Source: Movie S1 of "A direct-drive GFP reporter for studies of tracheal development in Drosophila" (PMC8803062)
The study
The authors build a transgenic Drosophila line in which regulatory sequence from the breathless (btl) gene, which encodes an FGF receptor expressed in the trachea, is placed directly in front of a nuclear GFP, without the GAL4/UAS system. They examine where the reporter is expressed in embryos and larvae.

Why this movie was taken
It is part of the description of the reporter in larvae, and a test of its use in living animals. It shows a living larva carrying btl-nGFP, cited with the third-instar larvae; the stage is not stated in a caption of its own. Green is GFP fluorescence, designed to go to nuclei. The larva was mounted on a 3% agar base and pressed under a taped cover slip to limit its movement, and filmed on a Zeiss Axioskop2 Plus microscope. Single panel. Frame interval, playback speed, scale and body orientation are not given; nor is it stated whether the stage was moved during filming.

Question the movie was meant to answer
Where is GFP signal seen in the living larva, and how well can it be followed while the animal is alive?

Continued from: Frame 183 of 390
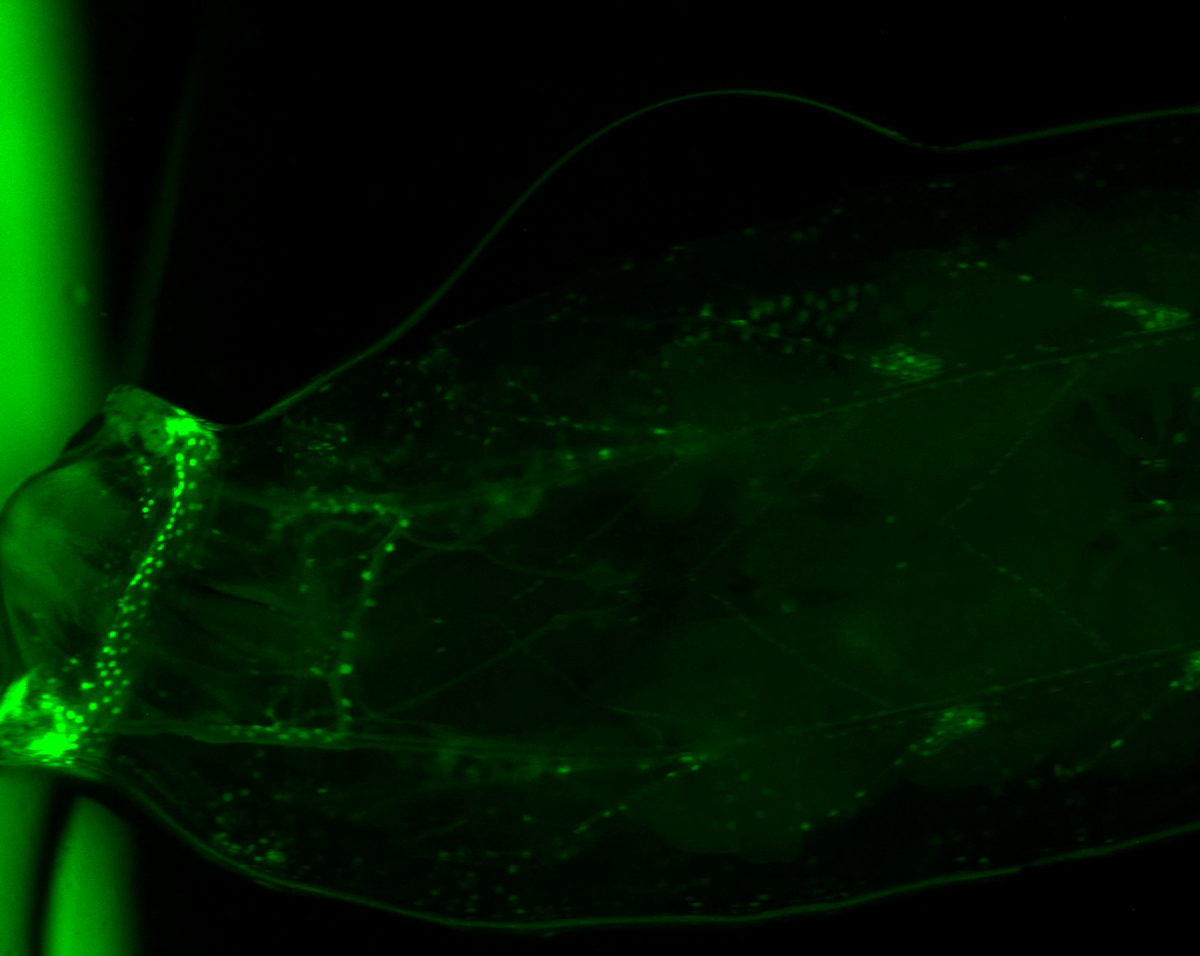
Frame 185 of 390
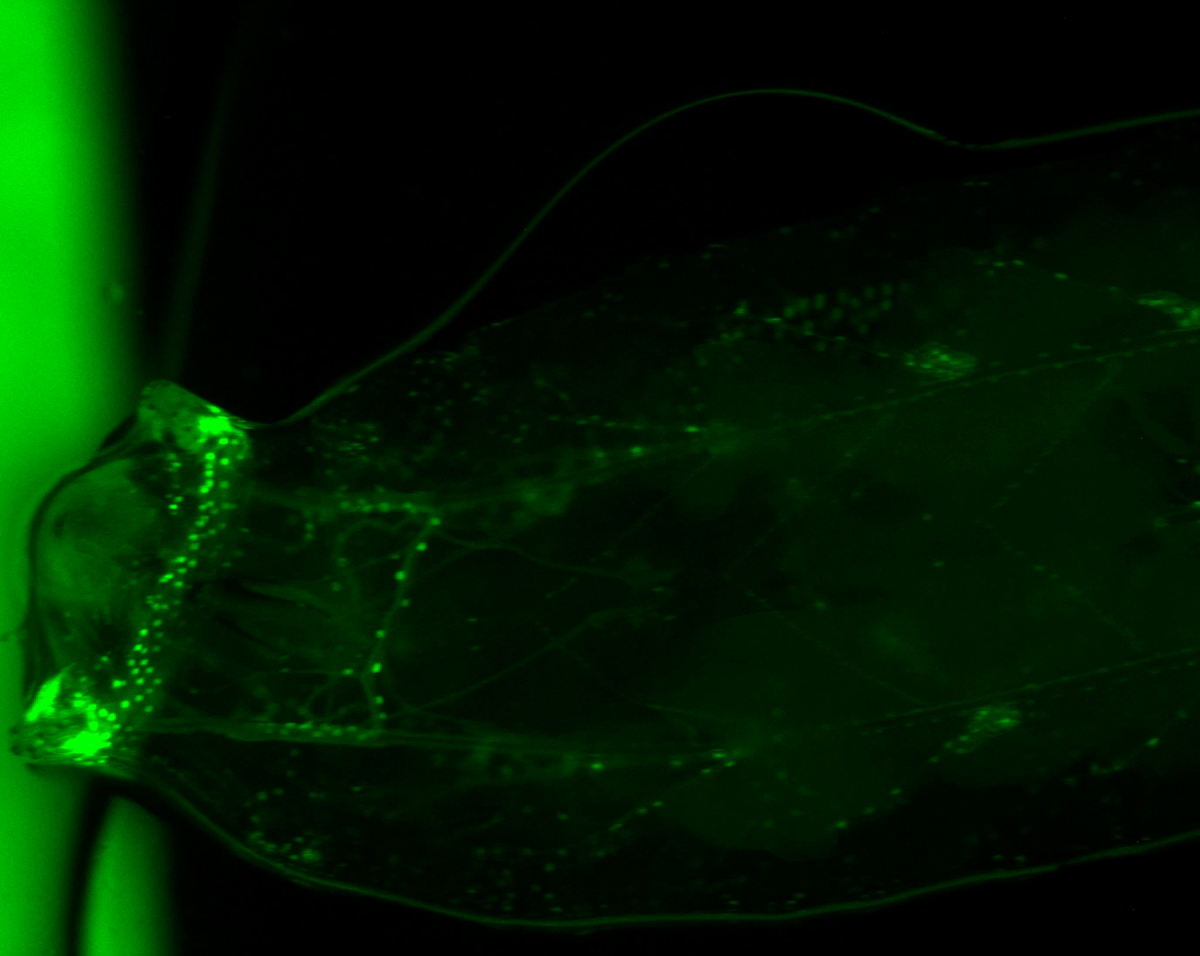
The front-end tissues have paused: the transverse tube, probably the cerebral anastomosis, stops recoiling and now travels with both trunk junctions and the compact nuclear groups. The objects outside the larva shift by nearly the same amount, so most of this movement is still stage or mount movement, slowing markedly in the second step. The tube keeps its nuclear order and has nearly lost its bow, consistent with an elastic epithelium settling once the internal push or pull eases.

The bright nuclear band changes more locally. Its middle loosens from a narrow file into a broader scatter while its two flank clusters stay in place. This suggests that a fold of tissue is opening slightly as the head deforms, although a small tilt or focus change could look similar. It modestly favours folded epidermis over a tube for the band. Ahead of it, the head's rounded outline is now more fully visible, and its fan-like streaks fade as internal tissue shifts or leaves focus.

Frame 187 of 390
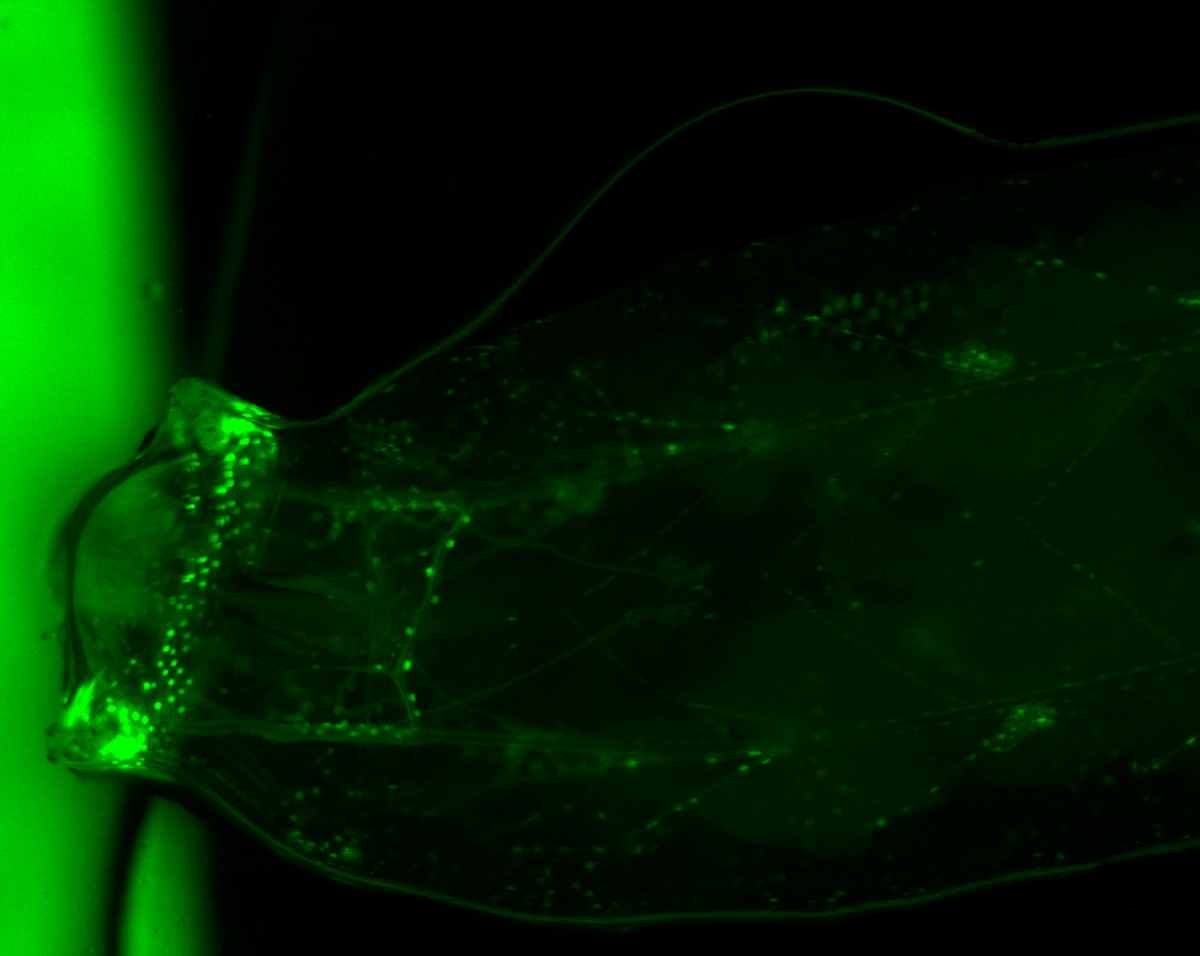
The larva's front end is lengthening slightly as its nuclear band slides toward the head. The compact nuclear groups travel with the objects outside, so stage or mount movement carries the whole animal, but the anterior tissues follow less fully. The transverse tube lags a little, one trunk junction moving away from its compact group while the other changes less. Its nuclei keep their order and it does not bow again, suggesting gentle stretch along the trunks, perhaps from relaxing muscles or body-fluid pressure.

The middle of the band lags most, covering only about half the shared distance, whereas the flank tips and head outline nearly keep pace. The gap between band and head outline therefore narrows as the band's nuclei spread into several loose files, and a thin edge appears behind one end. This sliding within the flanks further favours a sheet of folded epidermis over a tube, with the head probably drawing in or the fold rolling forward; a slight tilt could contribute.

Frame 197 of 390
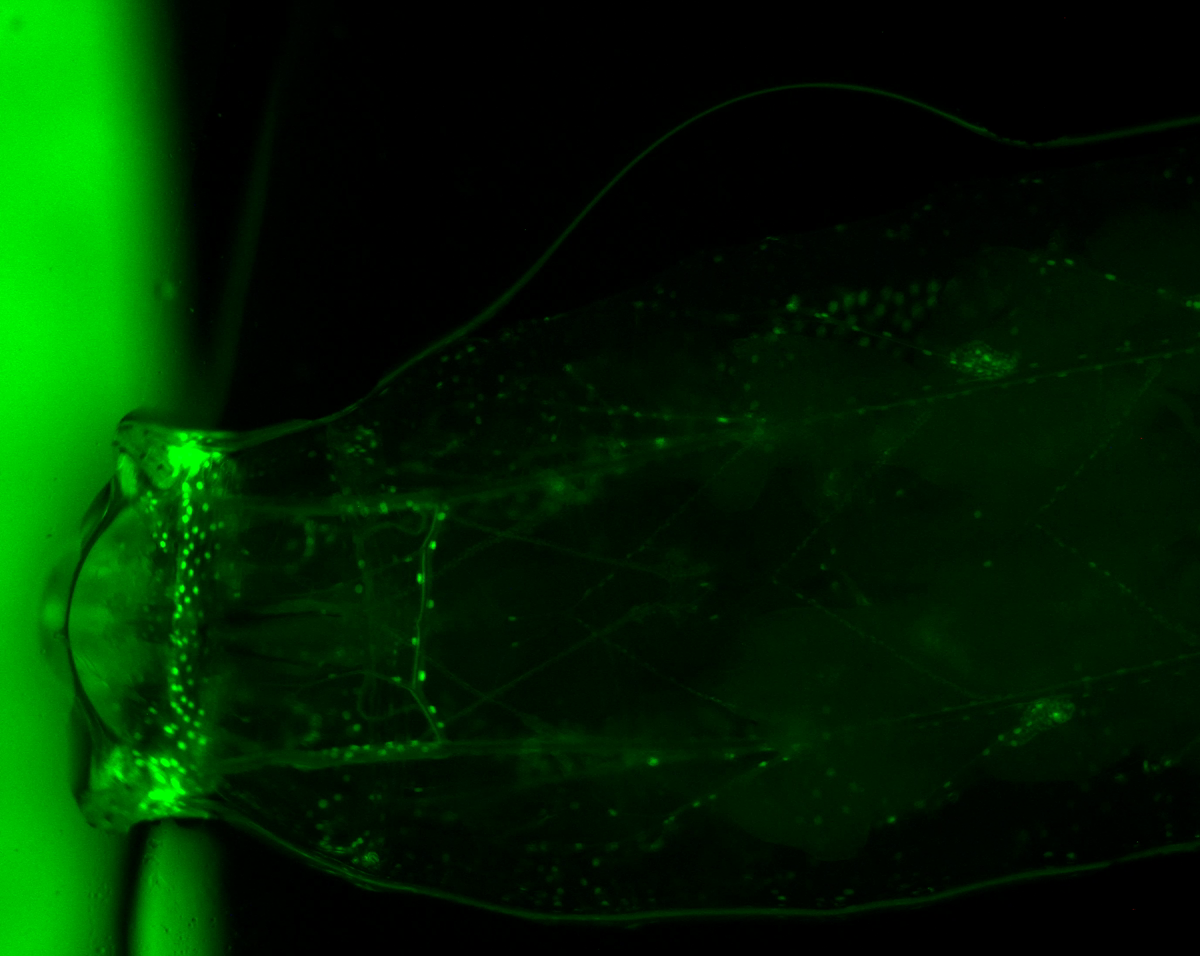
The larva's front end is swinging out of its sideways bend and squaring up with the body axis. The compact nuclear groups and the specks outside soon shift little, so stage movement no longer dominates. At first both trunk junctions move headward, away from their compact groups, so the whole front end extends. Then the sides part: the flank cluster and junction on the formerly pinched-in side go on advancing, while those on the opposite side draw back, so that side's spacing ends about where it started. Both flank clusters move sideways in the same direction, gradually through the interval, and the transverse tube turns with them. This is the reverse of the earlier tilt, so muscles that had shortened on one side are probably relaxing, perhaps with some opposite contraction. The slight lengthening noted at frame 187 continues as the opening phase of this unbending.

The tube's nuclei keep their order, so the trunk connection tolerates the swing. The nuclear band turns with the flank clusters, and its middle tightens into a narrower file as the head outline becomes more symmetrical. This is consistent with a fold partly closing again, though tilt could contribute.

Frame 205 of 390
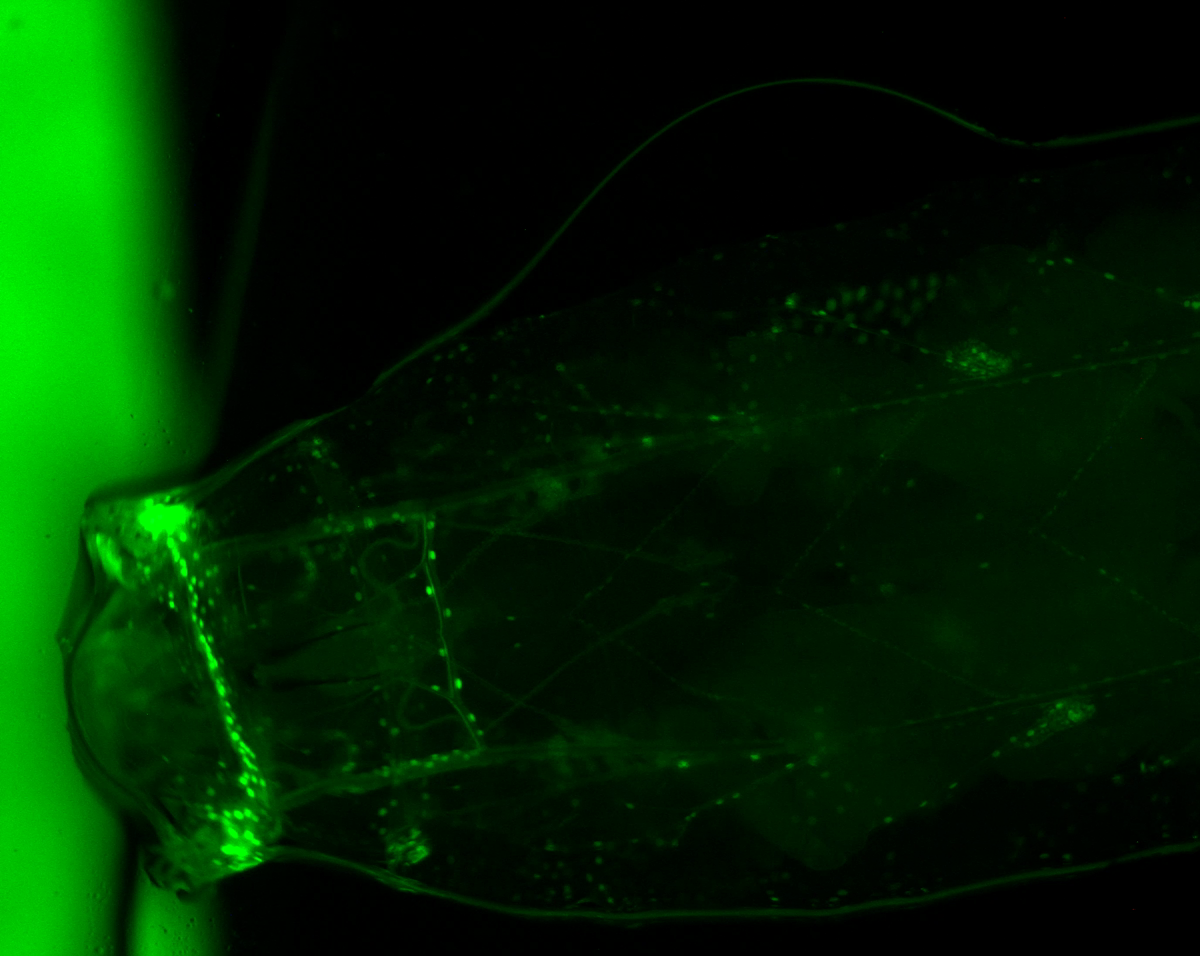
The larva's front end swings toward one flank, probably as muscles on that side shorten while the opposite side relaxes or lengthens slightly. The mount edge and far body wall hold nearly still, so this is the animal's own movement: after little change at first, the cluster on the shortening flank draws tailward, the opposite cluster advances slightly, and both shift toward that flank. The transverse tube turns with them, its junction on the shortening side nearing that side's compact group while the other spacing grows only a little. As it turns, the tube also loses about half of its remaining headward bow, so its pull from the front may be easing as the trunks are realigned.

A looser nuclear group just behind the shortening flank is carried tailward and bunches up, while its partner moves headward. This fits local compression, though focus may contribute. Thin curled tracheae beside the tube become clearer; they could hold slack that lets internal organs move without tearing branches.

The nuclear band tightens into a nearly single oblique file, further supporting a closing fold. Dark converging streaks behind it swing along and could be the cephalopharyngeal skeleton.

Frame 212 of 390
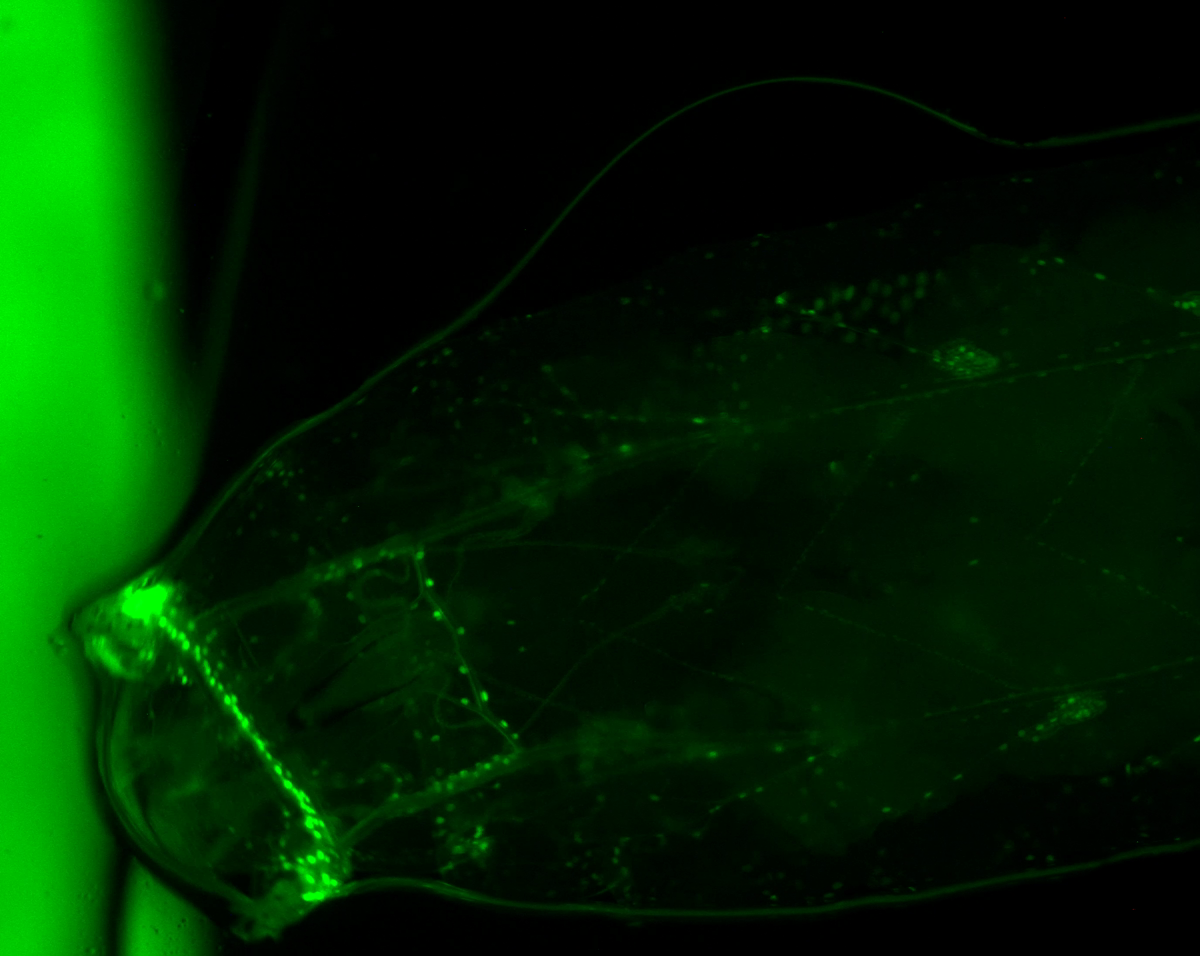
The larva keeps bending its front end toward the same flank, at a fairly steady rate, as muscles there probably shorten against pressurised body fluid. The inner-side flank cluster is drawn further tailward, while its opposite swings across and slightly headward. The trunk stretch between tube and cluster shortens on the inner side and lengthens on the outer side, where body-wall creases smooth out. The nuclear band turns more than the transverse tube, and the compact groups shift only slightly in opposite directions, so the bend is strongest at the head and fades tailward.

The band stays one narrow, straight file of nearly unchanged length, and the dark converging streaks keep their distance from it. Fold and probable cephalopharyngeal skeleton thus turn as a unit. The thin tracheae beside the tube stay curled, consistent with spare slack.

The loose group behind the inner flank spreads while still moving tailward, so its earlier bunching probably owed more to tilt or focus than compression.

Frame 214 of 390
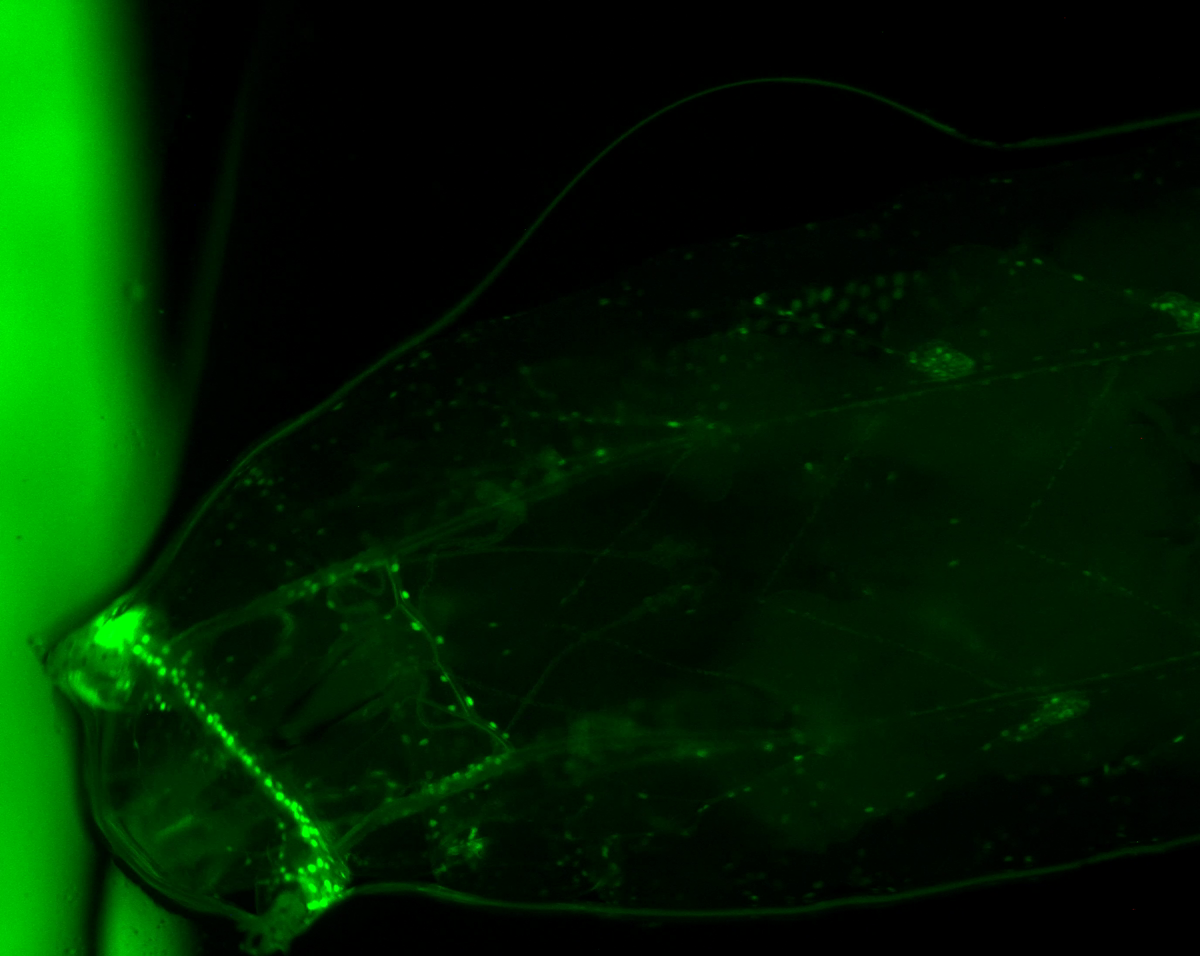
The larva is still bending its front end toward the same flank, most likely through continued muscle shortening there. The stage or mount has begun shifting again: objects outside the animal and the compact nuclear groups move together in the same direction. Relative to that shift, the inner flank cluster draws clearly tailward while the outer one swings across and slightly headward. The trunk stretch between tube and cluster shortens on the inner side, with only slight lengthening on the outer side, so one-sided shortening dominates.

Midway, nuclei near the outer end of the band smear across its length while those at the inner end stay compact. In the image, the outer side is therefore moving faster during each exposure, which briefly limits tracking of single nuclei. The band turns a little more than the transverse tube but keeps its length, and the probable cephalopharyngeal skeleton follows it.

A few nuclei near the outer end now separate from the main file, perhaps as the fold there opens or tilts; this could also be a focus effect.

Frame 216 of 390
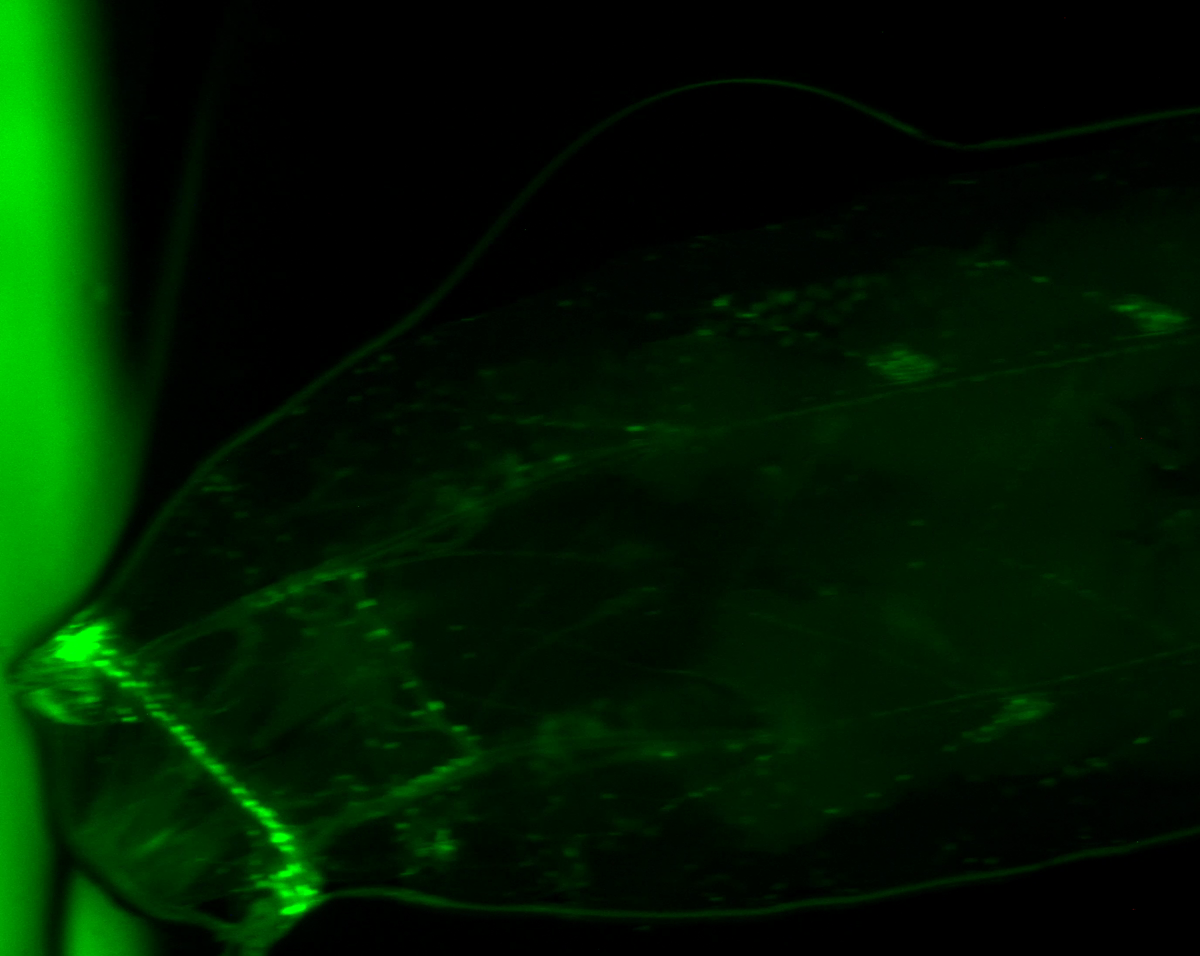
The larva's sideways bend continues but is running out, probably as the muscles on the inner flank near the end of their shortening. The compact nuclear groups and specks on the mount travel together and faster in the second step, so most displacement is again stage or mount movement. Against that shift, the outer flank cluster swings across and the inner one draws slightly tailward mainly in the first step; in the second, both nearly keep pace with the compact groups. The trunk stretch between tube and inner cluster therefore shortens only a little more.

The nuclear band stays narrow and straight, with nuclei still beside its outer end, so a short-lived focus effect is less likely there. The outer front corner slides along the mount edge, which may help resist further bending.

Nuclei throughout the body now streak in the same direction, unlike the earlier one-ended smear, as expected when the whole animal moves during each exposure. The transverse tube's nuclei remain countable, but its fine outline and the thin tracheae fade.

